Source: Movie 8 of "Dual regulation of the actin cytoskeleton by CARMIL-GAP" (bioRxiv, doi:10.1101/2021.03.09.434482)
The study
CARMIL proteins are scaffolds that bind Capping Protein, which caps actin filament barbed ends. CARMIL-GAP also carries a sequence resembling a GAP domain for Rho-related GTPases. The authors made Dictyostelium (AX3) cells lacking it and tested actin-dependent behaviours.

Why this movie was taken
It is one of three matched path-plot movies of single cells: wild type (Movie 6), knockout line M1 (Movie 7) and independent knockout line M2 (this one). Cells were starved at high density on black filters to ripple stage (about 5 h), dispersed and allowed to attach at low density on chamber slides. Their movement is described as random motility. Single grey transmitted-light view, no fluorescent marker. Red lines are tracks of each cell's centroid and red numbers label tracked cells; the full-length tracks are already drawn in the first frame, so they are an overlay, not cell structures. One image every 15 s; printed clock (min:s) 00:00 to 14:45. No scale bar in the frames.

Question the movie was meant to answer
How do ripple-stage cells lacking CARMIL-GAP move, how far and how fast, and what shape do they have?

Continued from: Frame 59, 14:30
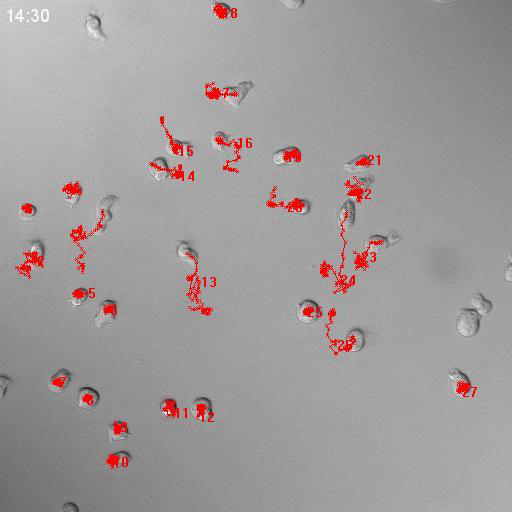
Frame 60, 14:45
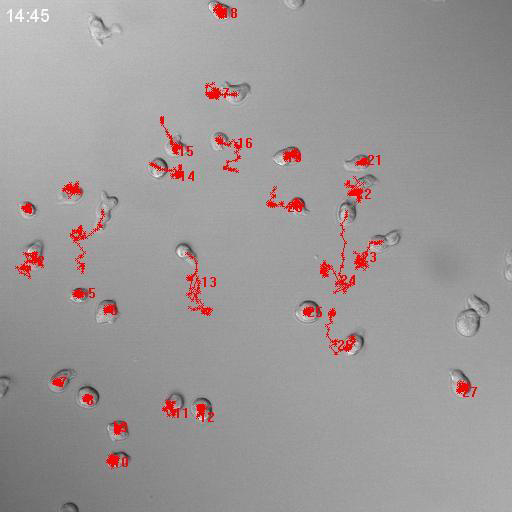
The knockout cells end the movie still reopening contests between protrusions. Cell 4's single curved lobe splits into two knobs, so I overstated that its fork had resolved. The untracked cell near the clock trades its one tapered process for several diverging projections, including a knobbed arm, probably as Arp2/3-driven assembly starts at rival sites. Cell 23 enlarges its end knob into a full lobe behind a narrow waist, probably as cortical tension drives cytoplasm into it; a bleb is also possible. Cells 7 and 20 extend new points, and 11 shifts its bulk upward.

Cell 24 withdraws its point and becomes oval with little advance, while 14 rounds further. Cell 25 stays circular.

Across 14:45, this line could polarise, retract its rear and run, yet most tracks stayed knotted within about a diameter. In other work, starved wild-type cells start a pseudopod about every 15 s, mostly by splitting the last one (PMC2668753), so brief protrusions alone are not the defect; probably too few build on the one before. Movie 7's line M1 is knotted in the same way, while Movie 6's wild-type cells are elongated and travel several diameters.

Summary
A Dictyostelium amoeba moves when one site of Rac- and Arp2/3-driven actin assembly wins, grips the substrate, and myosin II contraction brings up the rear. That is known from other work; no molecule is labelled here. These CARMIL-GAP-lacking cells remodelled their edges throughout, but most barely travelled. Extensions often lasted 15-60 s before collapsing or being replaced on another side, as in cell 20 (00:45-01:00 and 05:15-05:45) and cell 13 (gone by 05:15). The whole cycle still worked at times: cell 15 broke symmetry and ran by 02:30, cells 20 and 26 completed runs around 06:15-08:30, and cells 24, 23, 4 and 17 moved around 12:30-13:15. Cell 24 then kept about one cell diameter per minute until 14:30. Runs ended in rounding, splitting or redirection, and even the quietest cells later protruded. Starved wild-type cells also start a pseudopod about every 15 s, but mostly by splitting the last one, and lose about 40% of them (PMC2668753). So the likeliest limit is not making protrusions, nor their brief life, but making each one build on the last.

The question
Largely answered. About 17 of 27 tracks stay within roughly one cell diameter. The farthest travellers, 24, 13 and 4, end about three diameters from their starts (compare 00:00 with 14:45). Speed is intermittent: cell 24 covered most of its straight path in about three minutes (11:45-14:45). Absolute speed cannot be read without a scale bar. Cells are mostly compact, round or oval (05:45), with transient elongation (15 at 02:30, 14 at 11:45) and forked shapes (4 at 14:45). Movie 7 (line M1) looks alike: mostly compact cells on knotted tracks with a few travellers. In Movie 6, wild-type cells are mostly elongated or branched from 00:00, and many tracks span four to eight round-cell diameters, although a few stay put. Wild-type stretches measured there ran from about 0.4 to 2.3 diameters per minute, so cell 24's best run is within the wild-type range; what differs is how many cells run and for how long. Two independent lines agree, so the defect is reproducible, but rescue of random motility is not shown in these three movies. Wild-type cells also touch and gather into clusters, so some of their travel may be signal-guided.

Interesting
1. These cells may be less developed, not only mechanically impaired. Their protruding side can swing round or flip across the cell (24 at 08:30-09:45, 19 at 03:30-04:15), resembling the rotating and oscillating active-Rac1 domains of vegetative cells (PMC11658709). Wild-type cells cluster; these do not. Cell speeds show no shared rhythm, although weak pulses would be missed; cAMP waves typically recur about every 6 min (PMC10865387). Confidence is low. Test: measure cAMP receptor and early developmental gene expression, give cAMP pulses, and image a cAMP reporter and active Rac1 in all three lines.

2. Persistent protrusions need not move the body. Cell 19 held a curved lobe for over a minute around 11:45 without travelling, and some tips looked blurred, perhaps lifted off the substrate. Grip, not only actin assembly, may limit travel; in other work adhesion promotes a Scar/WAVE modification that shortens pseudopod life (PMC7425996), so an ungripped lobe might last longer. Confidence is moderate for the uncoupling, low for the cause. Test: reflection-interference or TIRF imaging, and traction force, against wild type.

3. Some cells form smooth knobs, sometimes behind narrow waists (10 at 05:45, 23 at 14:45), and cell 19 inflated and took back a round lobe (00:45-01:15). These may be pressure-driven blebs, perhaps from a weakened cortex. Confidence is low. Test: fast imaging of actin and membrane markers, with myosin II inhibition, in wild-type, knockout and rescued cells.

